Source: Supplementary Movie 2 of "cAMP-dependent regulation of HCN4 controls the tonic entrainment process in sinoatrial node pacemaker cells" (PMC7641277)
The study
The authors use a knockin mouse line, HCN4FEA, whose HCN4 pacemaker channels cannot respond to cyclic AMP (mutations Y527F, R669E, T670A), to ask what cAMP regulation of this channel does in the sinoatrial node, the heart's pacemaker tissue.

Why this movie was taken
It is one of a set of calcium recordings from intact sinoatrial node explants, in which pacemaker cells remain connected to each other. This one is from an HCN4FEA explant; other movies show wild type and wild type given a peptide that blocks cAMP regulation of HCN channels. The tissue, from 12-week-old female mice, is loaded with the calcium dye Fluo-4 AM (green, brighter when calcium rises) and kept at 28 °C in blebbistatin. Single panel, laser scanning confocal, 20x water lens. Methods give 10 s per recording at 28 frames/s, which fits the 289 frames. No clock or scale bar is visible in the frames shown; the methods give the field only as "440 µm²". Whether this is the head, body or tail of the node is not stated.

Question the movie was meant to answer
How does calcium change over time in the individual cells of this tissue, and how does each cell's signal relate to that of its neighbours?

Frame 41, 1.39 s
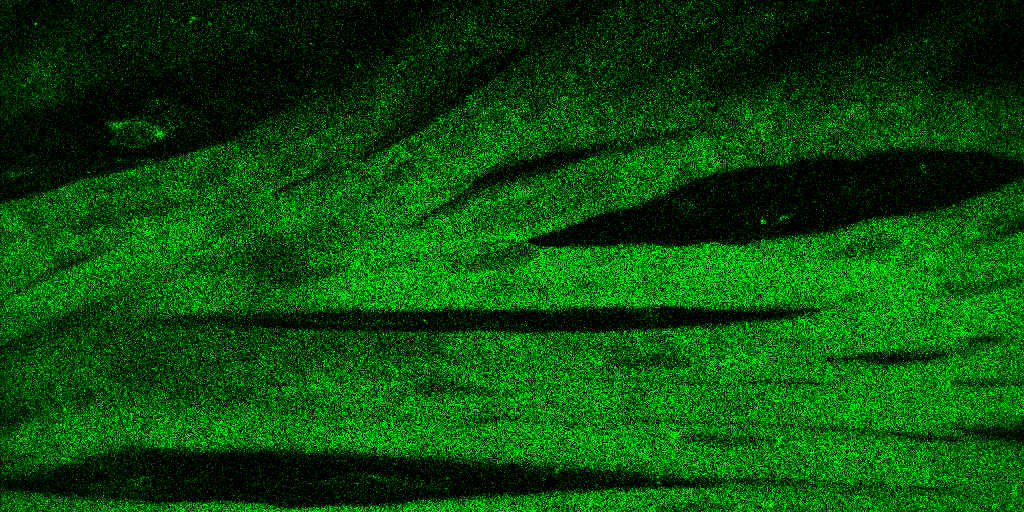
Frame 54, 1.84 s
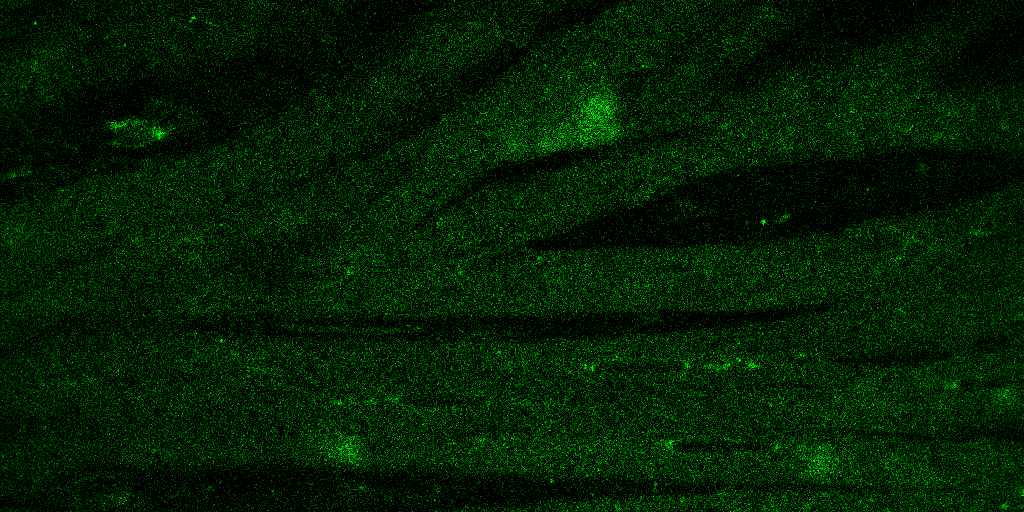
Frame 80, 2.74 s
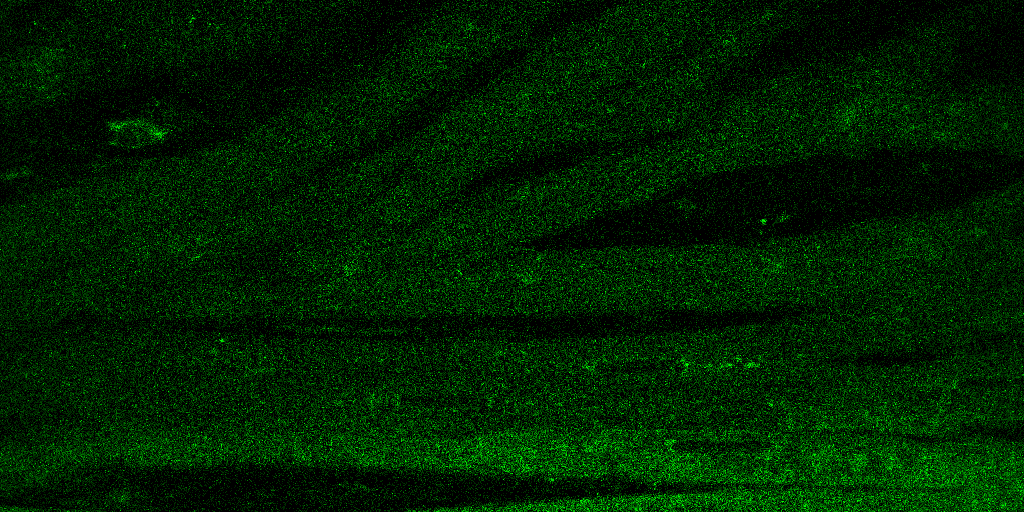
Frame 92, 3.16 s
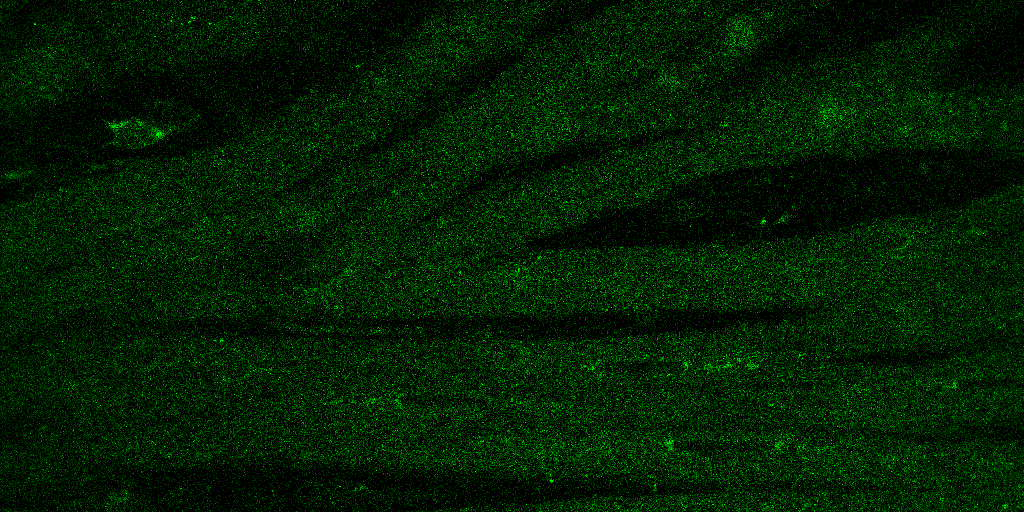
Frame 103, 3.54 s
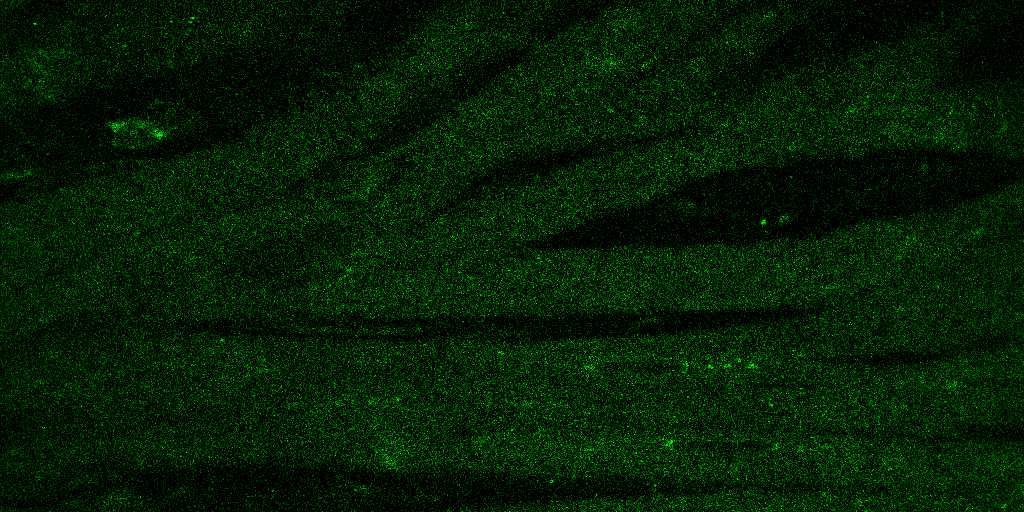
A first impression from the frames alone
The connected cells use two distinct beat intervals: isolated early beats have nearly the same interval as the later sustained fast run. Seen: in the kymograph most intervals up to about 7.0 s are 0.39 to 0.49 s. Single early beats near 1.4 and 5.2 s come after about 0.33 s, and all intervals from 7.0 s on are about 0.28 to 0.35 s. The early beats thus nearly match the later fast pace, with few values in between. The first two early beats are each followed by a longer pause (about 0.48 s). The one at 7.29 s is followed by a sustained run. Inference: a second, faster leading site outside the field may have captured the tissue briefly twice and then held it, or one site may switch between two modes. Neither would need HCN4 to respond to cAMP. Alternatives: re-entry, autonomic transmitter released in the explant, or light stress, since blue excitation is known to degrade blebbistatin into phototoxic products.

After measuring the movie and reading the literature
Mutant pacemaker tissue changes between two beat rates
In one recording, pacemaker tissue carrying a mutant channel beat slowly, gave two early beats that were each followed by nearly the same pause, and then settled into a faster rhythm, which fits the irregular heartbeat already reported for this mouse line.

What cannot be settled comes first. The cause needs whole-node maps, blockers and more mutant explants, and this paper offers one wide-field HCN4FEA movie. The only site test possible here came out negative.

The rhythm itself is real. I timed 26 beats below frame spacing by fitting transients in 106 tissue blocks with row-scan correction, then refitted with free amplitudes. WT, treated the same way, varies by 2.4 ms.

The tissue mostly beats every 429-462 ms until about 7 s. Two early beats come after 334 and 335 ms, with pauses of 490 and 494 ms. All nine intervals of the final run are 281-330 ms. Two components fit better than one, but one record with one lasting change cannot establish two fixed rates. Against the original wording, both early intervals are longer than all nine fast ones, 395 and 388 ms occur before two of three fast episodes, and the run keeps shortening.

Both early beats plus pauses total less than two median slow cycles (824 and 829 against about 870), and recovery looks alike. The paper's Methods describe this pattern when an early atrial impulse resets the node. It is suggestive only: there are two cases, the second follows an already short cycle, the third episode has no pause before the movie ends, and one site could produce the same times.

Left-right activation tilt is the same for 14 slow, 2 early and 9 fast beats, while an injected 2 ms tilt was recovered. This gives no support to a second site, but the field is only about 215 um wide and fires almost at once, so a distant one remains possible. Local calcium events show no excess before early beats. Amplitude and diastolic level are flat, with no sign of light damage.

WT is regular (1 of 1). WT with the blocking peptide is irregular but not in two groups. No causal statement about cAMP follows from single explants.

The paper reports dysrhythmia in vivo and larger fluctuation in isolated mutant preparations and plots slow and fast bouts in the ECG. Its calcium figure uses this field only for subthreshold events. Competing fast and slow sites are known in rat and human atrium.

Verdict: a real example of known dysrhythmia. Only the beat timing of this explant is new, and its mechanism is open.

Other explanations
Rough shares of one cause.
1. Second site or exit pathway that resets the slow leader: 40%. FOR: matched pauses, 2 of 2; competing superior and inferior sites exist in rat and human atrium (PMC7770336). AGAINST: left-right tilt is 0.11 (slow, 14 beats), 0.17 (early, 2) and 0.07 (fast, 9) ms per half-width, SD 0.5-0.9; an injected 2 ms tilt was recovered (2.6 and -1.5 against 0.56 with none). The field is about 215 um wide (from the Fig. 6 bar) and fires almost at once, so a distant site is not excluded. Vertical tilt is mixed with row scanning.
2. One pacemaker changing rate, including the paper's nonfiring-cell model: 35%. FOR: intermediate 395 and 388 ms before 2 of 3 episodes; run keeps shortening; no tilt change. AGAINST: equal pauses after single early beats are not obviously predicted.
3. Re-entry: 10%. FOR: couplings 334 and 335 ms. AGAINST: two only; run cycles vary; no circuit seen.
4. Local transmitter release: 5%. Untested.
5. Light or blebbistatin stress: 5%. FOR: the run comes late. AGAINST: early beat at 1.4 s, flat amplitude and diastolic level, WT regular (1 of 1) under the same stated method.
6. Other, including exit block or parasystole: 5%. AGAINST exit block: 435/307 = 1.4 and 824-829 is not a multiple of 307. AGAINST parasystole: fixed coupling, two beats.
A frame or splice artefact is under 2%: no repeated frames and steady WT timing.

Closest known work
Nearest: PMC7641277 (source, opened in parts). Same line; reports dysrhythmia in vivo and in isolated preparations and plots slow and fast bouts in vivo. Left as new: only the beat timing of this one explant (2 early beats with matched pauses, then a fast run).
PMC7770336 (opened, passages): two competing right-atrial pacemakers in rat and human that cluster with fast and slow rates. Differs: species, drugs used to change rate, sites mapped.
PMC5830425 (opened, passages): HCN4 knockdown mice with sinus arrhythmia and a comet Poincare plot. Differs: in vivo, and autonomic block removed the variability.
PMC7928380 (opened, passages): beat variability in isolated normal mouse and rabbit SAN, from electrograms.
PMC6981137 (opening only): beat-to-beat variability and re-entry in human SAN with conduction failure.
PMC3923067 (opening only): cycle-length restitution in a mouse SAN cell model.

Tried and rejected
- First full-resolution fit gave no output; replaced by the 4x-binned fit.
- Per-beat activation maps and tilt test with injected control: no difference between beat types. This counts against a second site near the field.
- Local diastolic calcium events as a trigger: at frames 4-8 after the peak there are 2 before each early beat, within the slow-beat range of 0-7, so no excess. None precede the 388 ms beat. Events gather late in diastole, so their scarcity in the fast run may only reflect short diastole.
- Exit-block ratios do not fit.
- Correction to a check: its second printed early sum (938) used a wrong index; from a check it is 829 ms. Its slow mean (435) includes the 395 ms interval; without it the mean is about 438.

